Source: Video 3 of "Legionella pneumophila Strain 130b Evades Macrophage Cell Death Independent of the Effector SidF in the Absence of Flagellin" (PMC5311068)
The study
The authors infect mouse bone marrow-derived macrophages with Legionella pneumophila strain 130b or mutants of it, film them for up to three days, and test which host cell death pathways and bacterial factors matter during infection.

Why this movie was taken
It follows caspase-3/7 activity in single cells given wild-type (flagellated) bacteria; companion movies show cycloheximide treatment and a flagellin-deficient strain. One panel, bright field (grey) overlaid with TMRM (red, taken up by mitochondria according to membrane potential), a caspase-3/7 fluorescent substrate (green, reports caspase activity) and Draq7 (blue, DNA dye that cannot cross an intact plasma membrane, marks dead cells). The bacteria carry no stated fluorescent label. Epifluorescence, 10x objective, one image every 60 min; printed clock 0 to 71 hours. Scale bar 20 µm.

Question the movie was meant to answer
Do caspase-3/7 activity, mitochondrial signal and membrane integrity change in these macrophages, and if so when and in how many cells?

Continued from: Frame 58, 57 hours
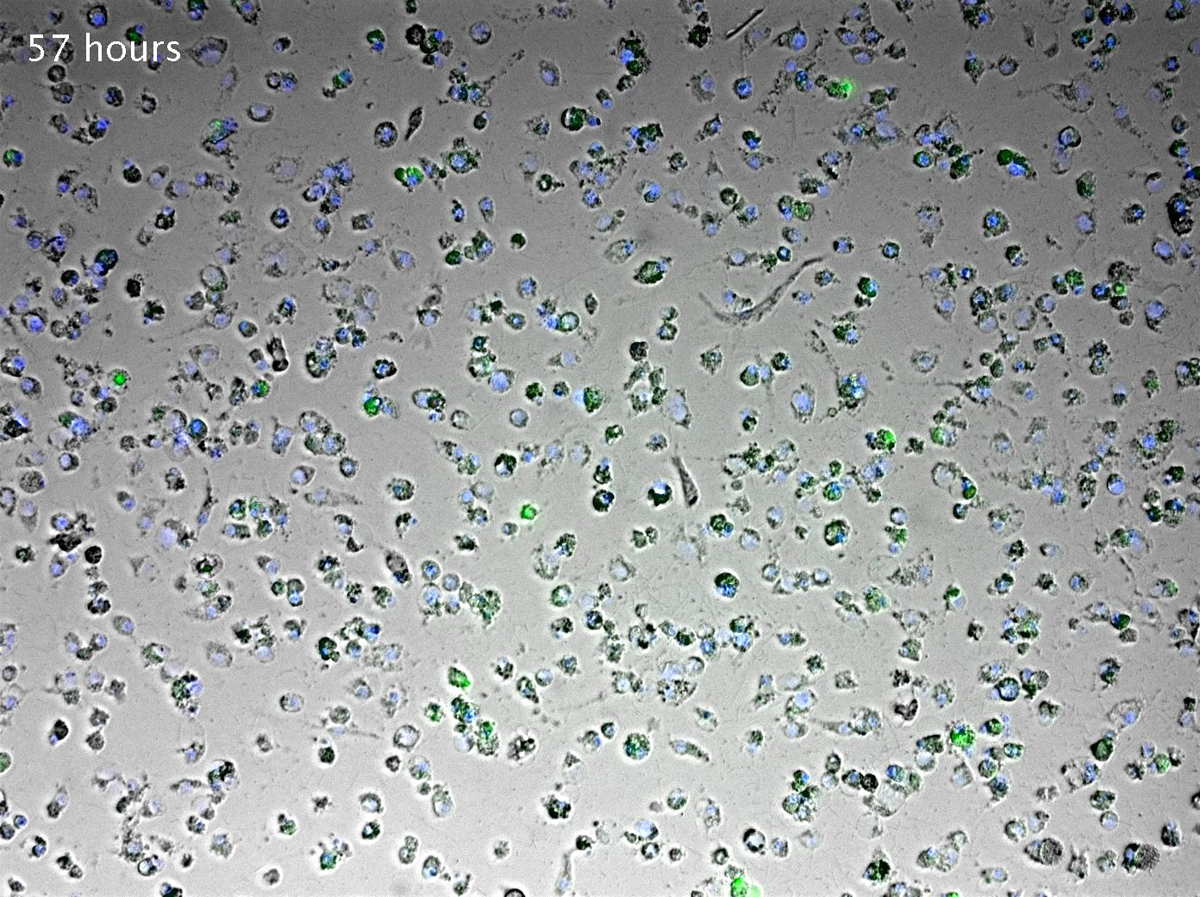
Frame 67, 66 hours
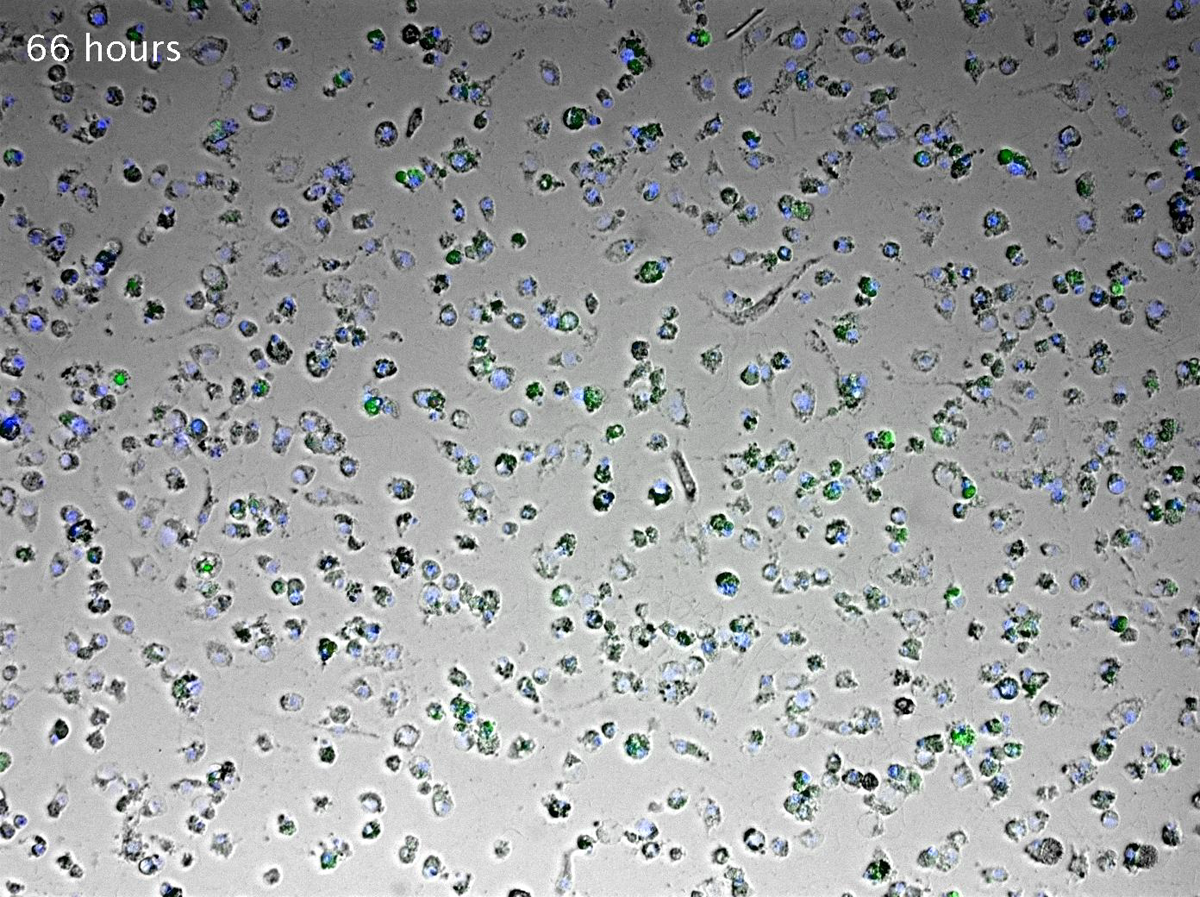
The wave of apoptosis is running down because few active macrophages remain, although several still die during these nine hours. Left of centre, a spread cell with processes is round and dark by 60 hours, strongly caspase-3/7-positive at 62, and dim with Draq7 by 63. Further left, another is caspase-positive only at 63 and Draq7-positive by 64, while one near the left edge keeps its caspase signal from 63 to 65. The first two show membrane failure within about an hour of detectable caspase activity.

Most bodies still bright at 66 hours, about two thirds, were already bright at 57 and have barely changed. They are probably long-lived apoptotic bodies that retain cleaved reporter, not necessarily cells with ongoing caspase activity. A background haze from 58 to 63 hours raises both death signals, so counts in those hours are unreliable.

A motile macrophage at the left edge extends a long process at 62 hours while carrying Draq7-positive material, probably an engulfed corpse. A strongly Draq7-positive body lies nearby by 64, but its identity is uncertain. The middle two spindle-shaped survivors still lack both markers, although one looks more granular and the other thicker.

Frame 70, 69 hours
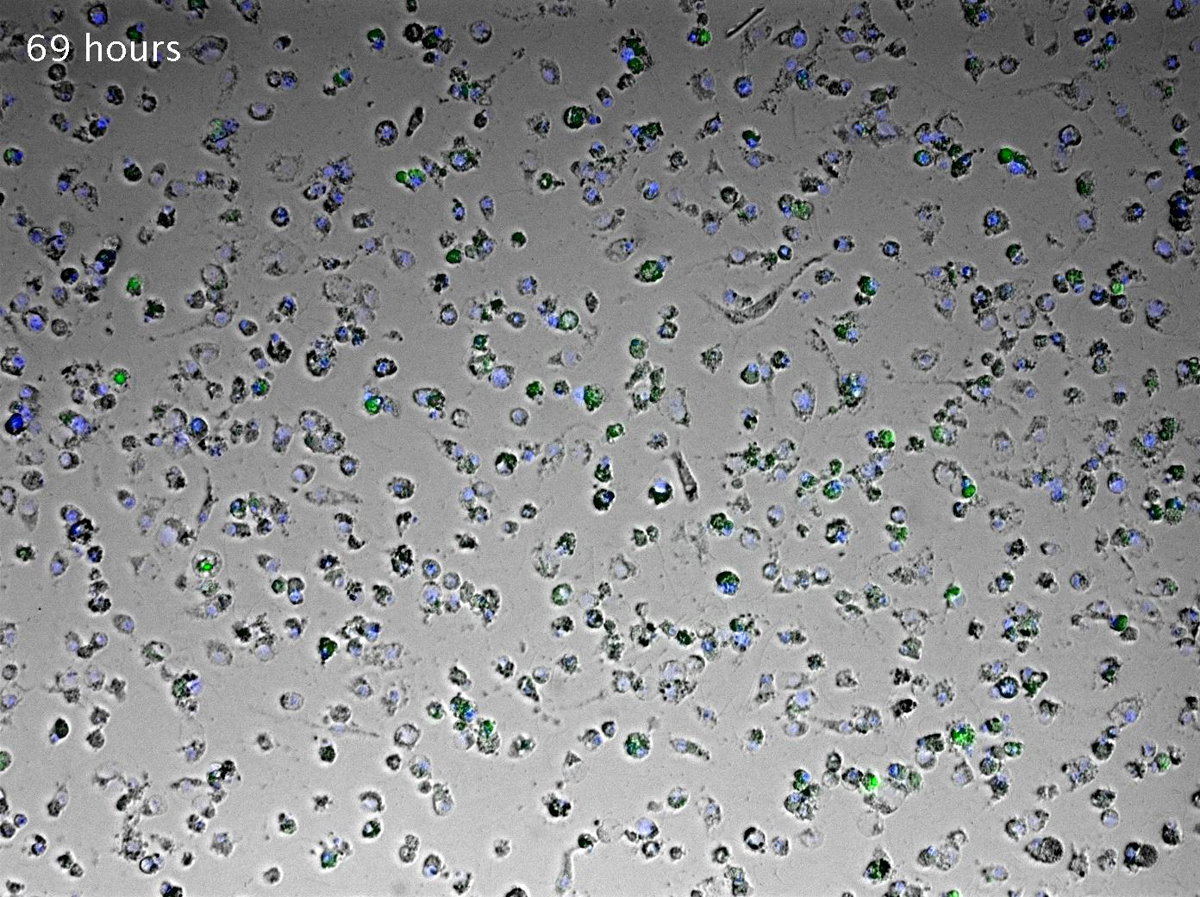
Apoptosis has slowed to a trickle: only about three macrophages visibly switch on during these three hours, while most other caspase-3/7-positive bodies keep their place and brightness, supporting the idea that they are stable corpses retaining reporter.

The new entries differ in speed. In the lower right, a dark, compact macrophage without clear caspase signal at 66 hours is positive along one side at 67 and stays strongly positive through 69. At the left, a weakly positive cell brightens by 68 and is already dimmer at 69. A third, above the shorter middle spindle-shaped macrophage, goes from dark to moderately positive at 68 and fades within the hour. Neither fading cell shows clear Draq7, so membrane failure is likely but unproven.

Both middle spindle-shaped survivors still exclude Draq7 and lack caspase signal. The longer one still reshapes its processes, so the granularity I noted at 66 hours was not a sign of imminent death. They may be uninfected or resistant, but unlabelled bacteria leave this open.

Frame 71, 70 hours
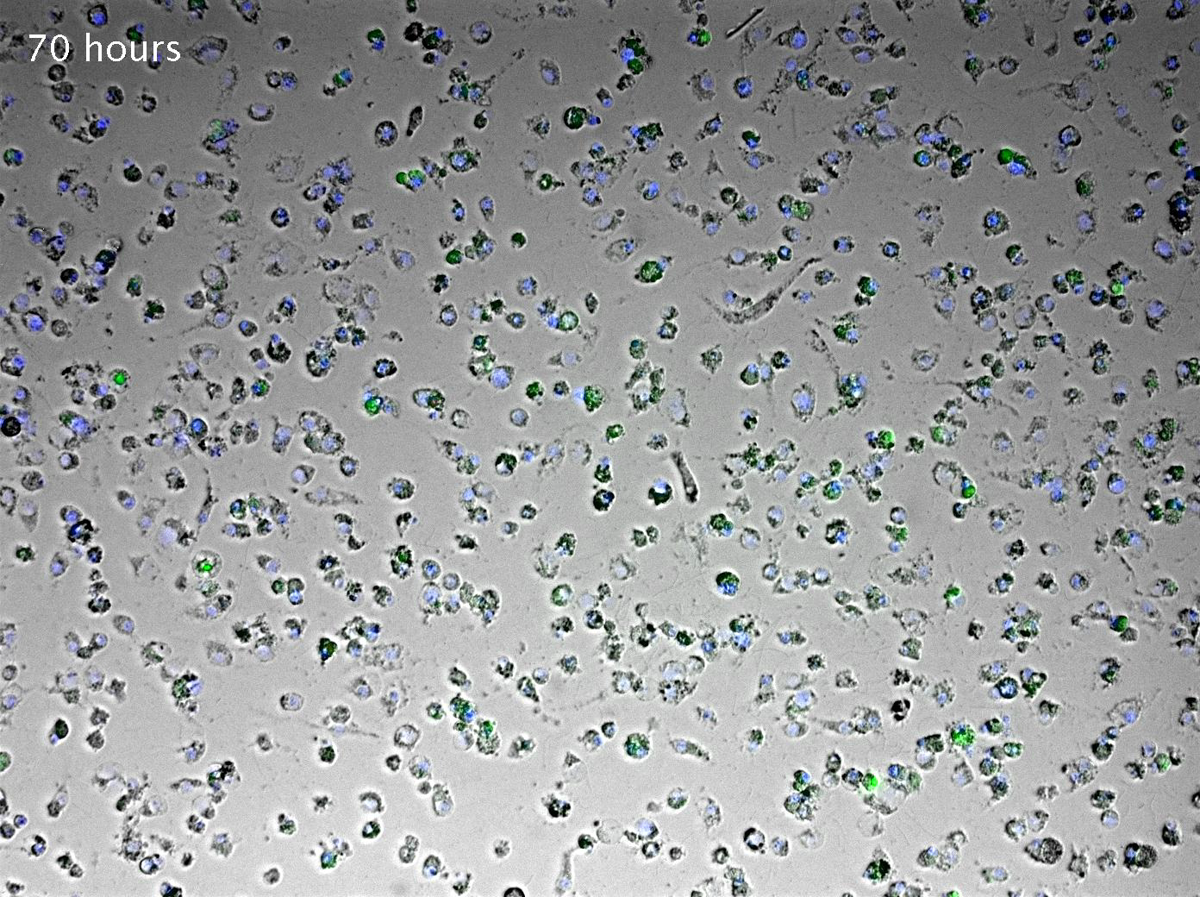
Death has almost run its course: during this hour nearly all the corpses keep their place and signal, and most bodies still bright with caspase-3/7 signal are the same ones as at 69 hours, as expected for stable corpses retaining reporter.

Two bodies at the left do change. The caspase-positive cell that was already dimming at 69 hours drops to a dim trace, and weak Draq7 appears in it for the first time. Its membrane has therefore probably failed, about two hours after its caspase signal peaked, and reporter has leaked out. At the left edge, a clump with strong Draq7 shows much less of it. That signal had already risen and fallen over the previous hours, so rotation or movement by a neighbouring cell explains the change better than loss of DNA. Further in, one dark, granular cell gains a modest caspase signal on one side, the only likely new entry.

Both middle spindle-shaped macrophages remain free of death markers. The longer one has slimmed and drawn in its far end, so it still remodels its cytoskeleton.

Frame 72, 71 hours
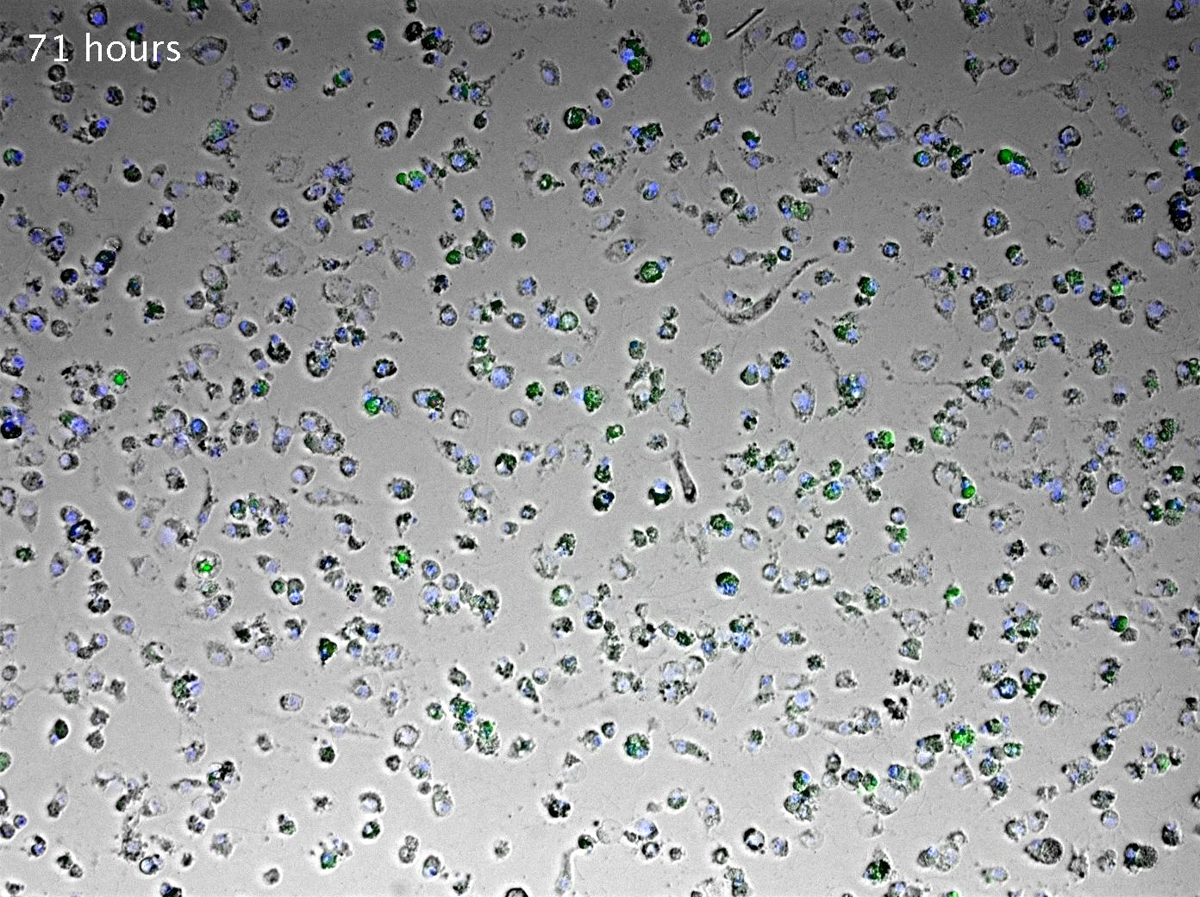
Death has nearly exhausted the macrophage layer, and only a couple of cells visibly change state in this last hour. The dark, granular cell left of centre with modest caspase-3/7 signal at 70 hours is now strongly positive, confirming it as a real late entry. In the lower right, a bright caspase-positive body dims sharply without clear new Draq7, so reporter has probably leaked out. At the left edge, Draq7 partly returns on and beside the dark body, as expected if the stained material is being moved or turned.

Both middle spindle-shaped macrophages still lack death markers, and the shorter one has narrowed at one end, so it still remodels its shape.

Over the film, most macrophages lost membrane integrity, asynchronously and by what look like two routes. Before 15 hours most swelled and took up Draq7 without detected caspase activity, as in pyroptosis. From about 20 hours most new Draq7 uptake followed caspase activation, and both signals were most frequent between about 21 and 33 hours. Unlabelled bacteria and unstable TMRM leave infection status and mitochondrial collapse unresolved.

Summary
Macrophages normally destroy engulfed bacteria. From other work, *Legionella* blocks this with injected effectors, while NLRC4 sensing of flagellin can trigger pyroptosis and other signals can trigger apoptosis. The layer began spread and mostly alive. Single cells died by 3 to 5 hours, and deaths jumped at 6 to 7 hours. Until about 14 hours most dying cells swelled and took up Draq7 without detected caspase-3/7 signal, as expected for lytic death, probably pyroptosis. Draq7-positive cells or remnants reached roughly 90 by 14 hours and 150 by 19. Caspase-positive cells then rose from fewer than ten at 14 hours to roughly 40 to 60 at 25 to 33 hours. Many cells rounded or blebbed, activated caspases, then lost membrane integrity, each on its own schedule. By 41 hours few spread cells remained, and new entries slowed as the supply ran out. At 71 hours corpses dominated, many probably retaining cleaved reporter, while two spindle-shaped macrophages near the middle still lacked both death markers and still changed shape.

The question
The movie answers this partly. Caspase-3/7 activity and membrane failure clearly change: about one caspase-positive and five Draq7-positive cells at 0 hours become roughly 60 and 270 at 25 hours, and most macrophages are dead by 57 to 71 hours. Caspase signal preceded Draq7 in only about 14 of 97 cells newly stained from 6 to 14 hours, but in about half of those from 20 to 25 and most of those from 26 to 35 (partly chance overlap in a crowded field). The fraction dying by apoptosis is uncertain, because reporter fades, brief activity can be missed, and caspase-1 can itself activate caspase-7 in flagellin-sensing macrophages (PMC2657210). TMRM falls almost everywhere within an hour, as it also does in both companion movies, so mitochondrial loss is not established across the layer. No companion movie shows uninfected, untreated cells and the bacteria are unlabelled, so *Legionella* cannot be shown to cause each death.

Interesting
1. The death route seems to switch, from swelling without caspase-3/7 signal to caspase-first death. In the companion movie with flagellin-deficient bacteria, about 14 cells take up Draq7 from 1 to 9 hours against 57 here, in a field with perhaps two thirds as many cells, while the later caspase-positive wave is similarly timed. This fits early flagellin-triggered pyroptosis, but it rests on one field each. Macrophages lacking NLRC4 or gasdermin D should lose only the early deaths.

2. Compact TMRM-bright macrophages are often next to activate caspases: about 60% of 94 such cells did so within five hours, against about 13% at random positions. A few carry both signals together (23 to 24, 33 and 43 hours), so caspases may act before mitochondria fully depolarise. I am moderately sure of the order, since shrinkage can concentrate dye. Imaging every few minutes with a cytochrome c reporter and a volume marker would test it.

3. The delay from detectable caspase activity to Draq7 ranges from about one hour to seven or more (35 to 43 hours), although about four fifths of the cells that took up Draq7 did so within three hours. The cause is unknown. Cells may differ in gasdermin E cleavage or in NINJ1, which drives rupture after apoptosis in other cells (PMC11829424). Macrophages lacking either protein, filmed faster, would show whether long delays become common.

